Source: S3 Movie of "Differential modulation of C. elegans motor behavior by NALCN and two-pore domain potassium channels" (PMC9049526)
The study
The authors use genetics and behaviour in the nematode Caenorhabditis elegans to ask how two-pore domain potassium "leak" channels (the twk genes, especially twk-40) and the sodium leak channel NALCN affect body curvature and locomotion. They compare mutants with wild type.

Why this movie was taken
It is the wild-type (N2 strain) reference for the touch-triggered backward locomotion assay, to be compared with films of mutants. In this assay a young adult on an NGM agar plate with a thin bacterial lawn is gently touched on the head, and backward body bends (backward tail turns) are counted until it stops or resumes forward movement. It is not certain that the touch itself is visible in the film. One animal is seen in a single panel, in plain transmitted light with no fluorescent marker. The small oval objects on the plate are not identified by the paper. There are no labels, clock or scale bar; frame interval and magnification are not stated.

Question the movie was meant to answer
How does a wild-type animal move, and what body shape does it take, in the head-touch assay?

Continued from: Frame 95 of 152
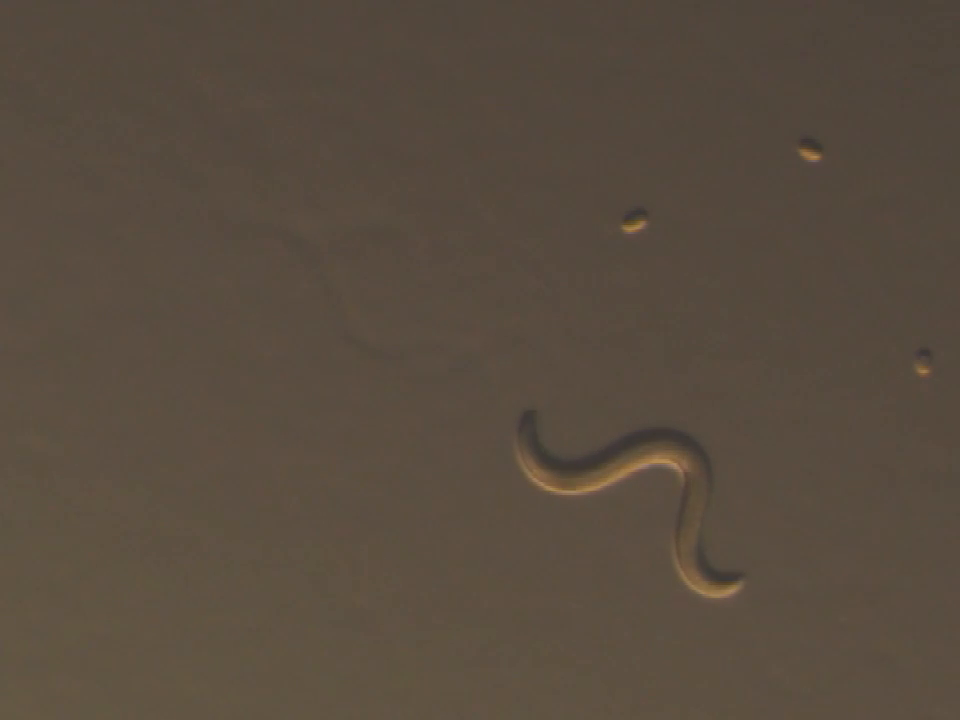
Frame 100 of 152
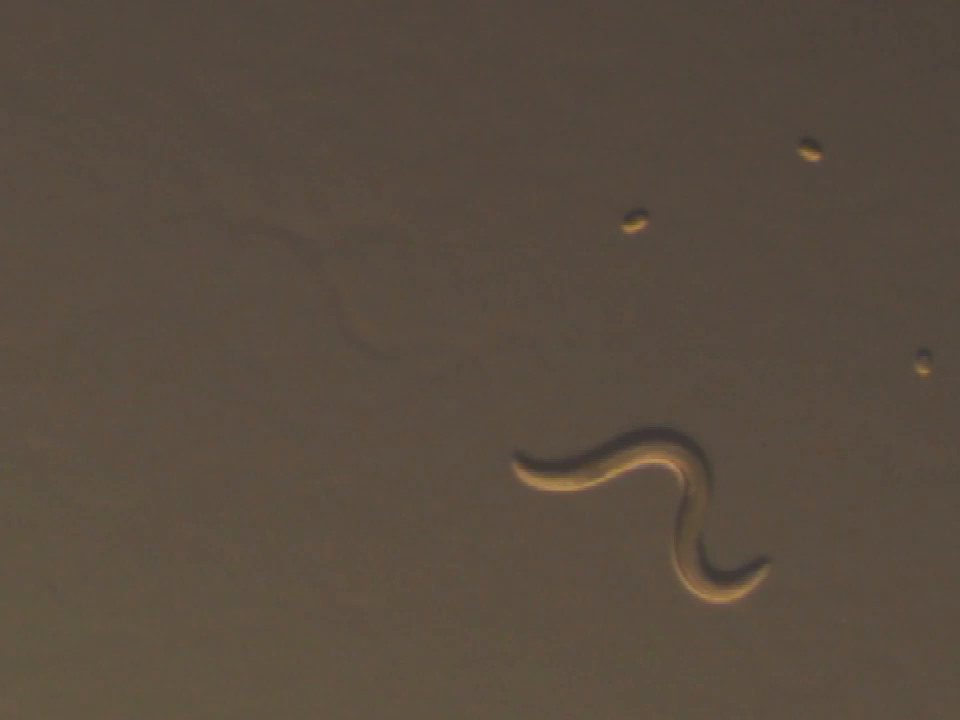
The worm is carrying its newest half-cycle from the tail toward the head. The rounded bend that formed at the tail stays nearly in place on the agar while the tip pushes out beyond it, turning from a short upward curl into a longer, straighter segment. Inner-side contraction therefore probably persists in the bend while muscle at the tail tip itself nears balance. The same stage appeared about 41 frames ago, again supporting a cycle of roughly 40 frames. The next switch is not yet due, and no opposite bend has begun.

At the other end, the upturned head is drawn down along its track and the bend next to it flattens, as expected when the oldest half-cycle starts to leave the body. The body slides nearly a tenth of its length in five frames, so the pace is held.

The rhythm shows no pause or turn, and the AVA-driven reversal continues. Both tips look tapered here.

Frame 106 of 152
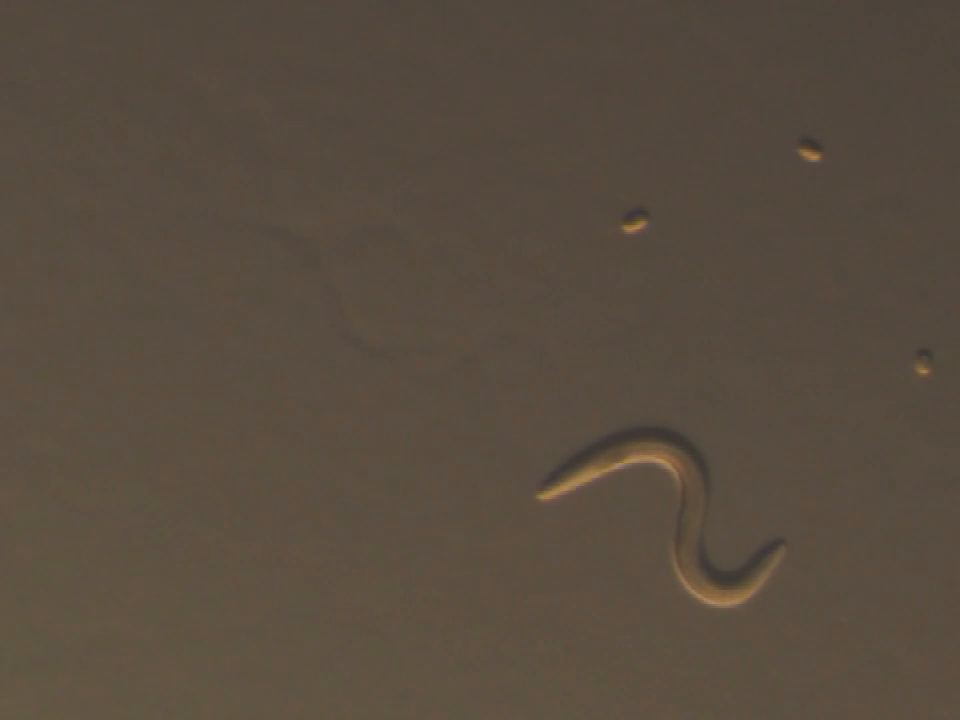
The worm is carrying another half-cycle off its head while its tail passes through a nearly straight phase. The upturned head unbends, swings into line and straightens where it joins the upper bend, so muscle that was shortened on its inner side has probably relaxed. The tail tip extends with little curvature, perhaps because the two sides are near balance before the next switch. If the 21-frame spacing holds, that switch is due about now, but no opposite bend has formed yet.

The two main bends stay deep and nearly fixed on the agar. The tail tip advances only about a sixteenth of a body length in six frames, perhaps two-thirds of the earlier pace, so the backward drive from AVA and A-type motor neurons may be easing. The movement is uneven between frames, however, and this is too short to call a stop. The worm has not changed direction.

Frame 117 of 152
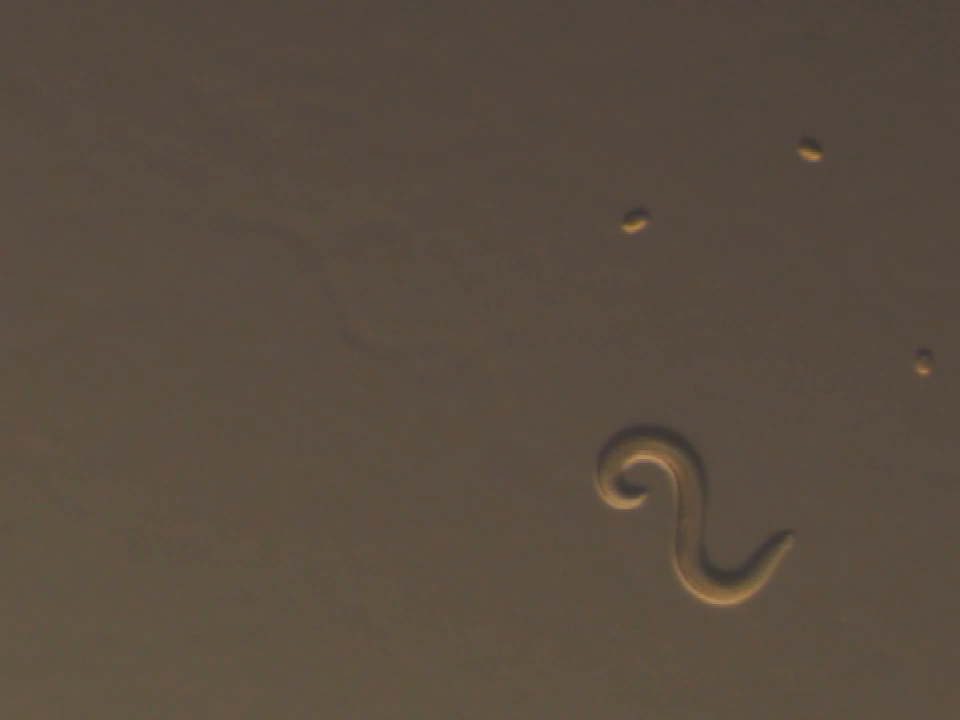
The worm has stopped backing and is making a deep turn with its head, probably the omega turn that often ends a touch-evoked reversal. The head, running back into the upper bend, does not settle at that curvature but keeps curling the same way: its tip hooks by frame 110, and the hook tightens into a nearly closed loop within about ten frames. The tail advances until about frame 112. Its tip only begins to level off, later than due, and the opposite bend never develops, so the slowing in my last note was probably the drive ending.

A deep curl starting at the head fits a switch from the AVA and A-type reversal program to a turning program. In other work, omega turns begin with a deep ventral head bend in which the RIV and SMD motor neurons are implicated, and they are most frequent after long reversals (PMC3614513), so the concave side is probably ventral. Only the head and neck are recruited here, while the rest holds its shape. The tail has just begun to slip back toward the body, but sustained forward travel has not begun.

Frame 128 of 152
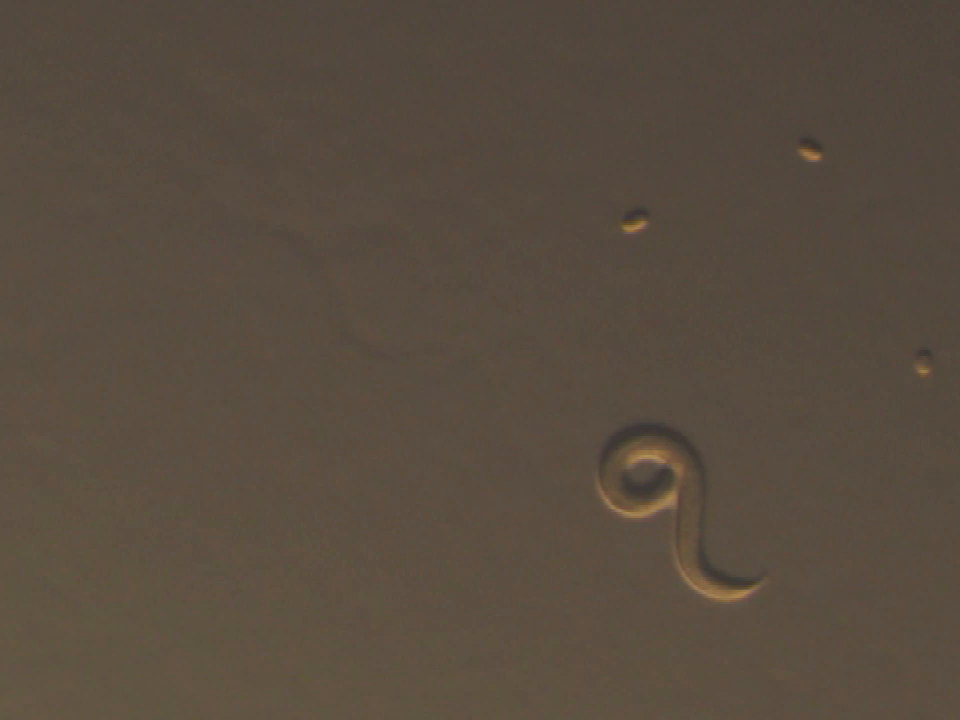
The worm has closed its omega turn and started to move head-first, so the drive has probably passed from AVA and A-type motor neurons to AVB and B-type. The head keeps following its own curl until it meets the body just behind the bend, around frame 123. The tail is meanwhile drawn back into the lower bend, about a tenth of a body length along its track, while both bends stay nearly fixed on the agar. The body is thus sliding opposite to its earlier direction, at perhaps half the earlier pace.

The trailing tip now shows a fine, whip-like taper, which supports it being the tail and the earlier run being a reversal. Inner-side muscle, probably ventral, must stay shortened through the head and neck to hold the loop. By folding back on itself, the worm can leave on a new heading, in nature away from the touch. The head tip is lost against the body, and whether it crosses over is not resolved.

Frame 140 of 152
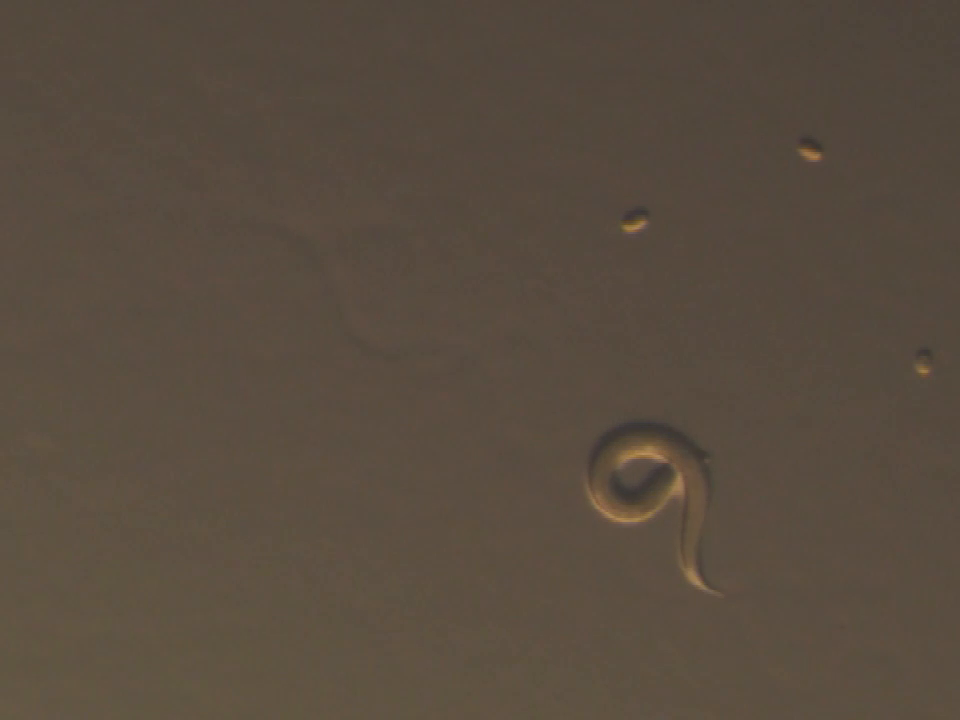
The worm drives forward through its own omega turn, and its head is probably now crossing the body. Late in the interval a small point appears on the outer side of the bend, in line with the arm of the loop running into the body. It is most likely the nose emerging from over or under the trunk, though its brief appearance leaves this uncertain.

The tail follows its track by about a tenth of a body length, moving faster toward the end, and the posterior bend flattens as the body leaves it. This supports forward drive by AVB and B-type motor neurons, still slower than the reversal.

The loop stays closed but widens slightly as thicker mid-body enters it. Inner-side contraction, probably ventral, is therefore likely passing backward from the neck into the trunk while the head advances. No opposite bend is visible at the head, so the turn is unfinished and normal forward undulation has not resumed.

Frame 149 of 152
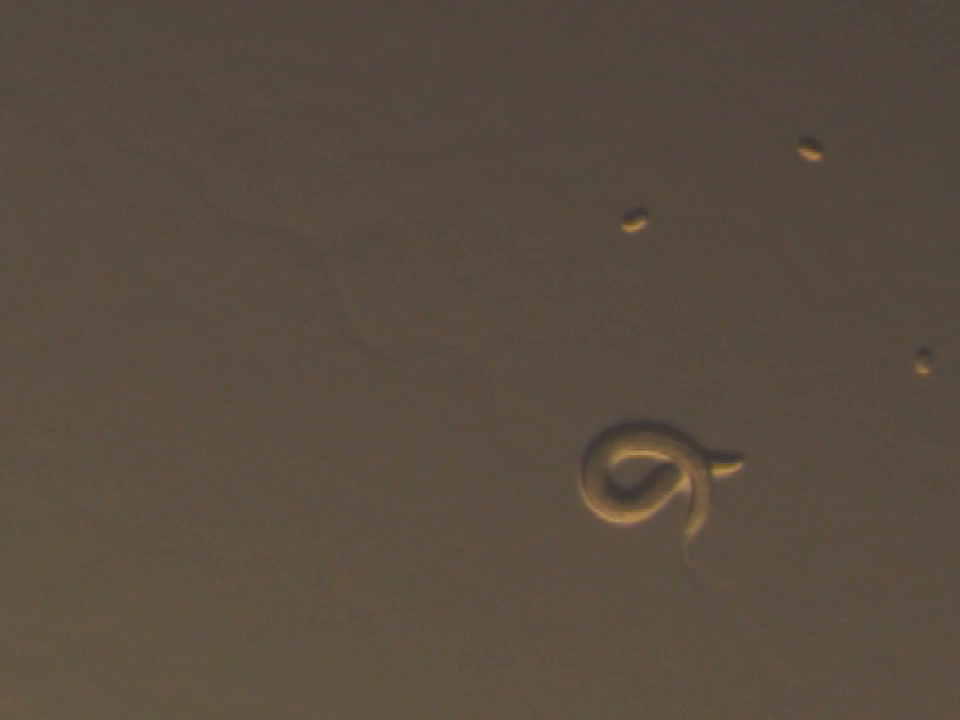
The worm has pushed its head out past its own trunk, confirming the crossing I suspected in the last note. The small point grows steadily into a tapered head about a tenth of a body length long, while the tail advances a similar distance along its track. That is a little faster than before, as expected if AVB and B-type motor neurons are increasingly driving forward crawling. The trunk's outline stays unbroken at the crossing, so the head probably passes beneath it.

The emerged head is nearly straight and no longer follows the loop's curve, with a slight upturn at its tip. Inner-side contraction, probably ventral, has therefore likely eased at the head while continuing in the trunk, where the loop stays closed and widens. The head now points nearly opposite to the way it faced during the reversal, so the omega turn has redirected the animal. The body has not yet uncoiled, and no sustained forward undulation is visible.

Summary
This wild-type worm reversed, made an omega turn and began forward movement on a new heading. From other work, AVA and A-type motor neurons drive reversal, AVB and B-type neurons drive forward crawling, and alternating dorsal and ventral muscle contraction travels along the body (PMC5780044). The tail led from the first visible movement, about frame 6, until about frame 112; frames 1–5 are one repeated image, so no initial pause is shown. New bends began at the tail, switching sign near frames 23, 41, 63 and 83, so a full cycle took about 40 frames. Older bends stayed nearly fixed on the agar as the body slid through them at about 1.5% of its length per frame, giving thrust with little slip. Travel eased by roughly a third between frames 100 and 106. By frame 110 the head tip had hooked and by 117 the head was deeply curled. The loop closed around frame 123, and the body slid head-first. The nose emerged at about frame 140 and clearly by 149, with the loop still closed; the last few frames are again a repeated image. The head is identified by a sharp boundary, probably where pharynx meets intestine, that stays about a sixth of a body length from its tip, and the tail by its fine spike late in the film. Neuronal activity was not seen. Without a frame interval, speeds are relative.

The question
The movie answers this largely. The wild-type animal reverses with a smooth, regular wave, carrying two or three alternating bends of similar depth, with no lasting dorsal or ventral bias (frames 1, 34, 77). The close match between frames 34 and 77 shows the posture repeating after one cycle. Five tail bends of alternating sign form before the run ends, about two and a half cycles, and none closes into a loop. In the paper's *twk-40(lf)* backward movie, the tail does bend into a closed loop during reversal, so this baseline is visibly shallower. A deep omega turn and head-first movement follow (frames 117–149). No touch or tool is visible, so I cannot confirm the trigger or response delay, and reversal may have begun before the film. One animal, without a scale, cannot give normal variation or absolute curvature.

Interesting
1. The head kept close to the body's track during the run, without obvious independent flexions. Tyramine from RIM suppresses head movements during touch-evoked reversal through LGC-55 in other work (PMC3614513), and may do so here. Confidence is moderate to low, because small flexions could escape this resolution. Film wild type, *tdc-1* and *lgc-55* mutants at higher magnification.

2. The next tail bend, due near frame 104, only began to level off at the tip by about frame 110 and never developed, while the head curled instead. Ending the reversal may be coupled to starting the turn. The sequence is fairly clear, but the coupling is a guess from one event. In other work, omega turns follow long reversals more often than short ones (PMC3614513), which fits this run. Image calcium in AVA, SMD and RIV together, then silence RIV or SMD at the end of reversal.

3. Forward sliding began as the omega loop was closing and continued while it stayed closed (frames 117–149), so forward drive and sustained turning, probably ventral, seem to overlap. Confidence in the overlap is good; its neural basis is unknown. Image AVB, B-type neurons and body-wall muscle calcium through the turn, with curvature tracking.

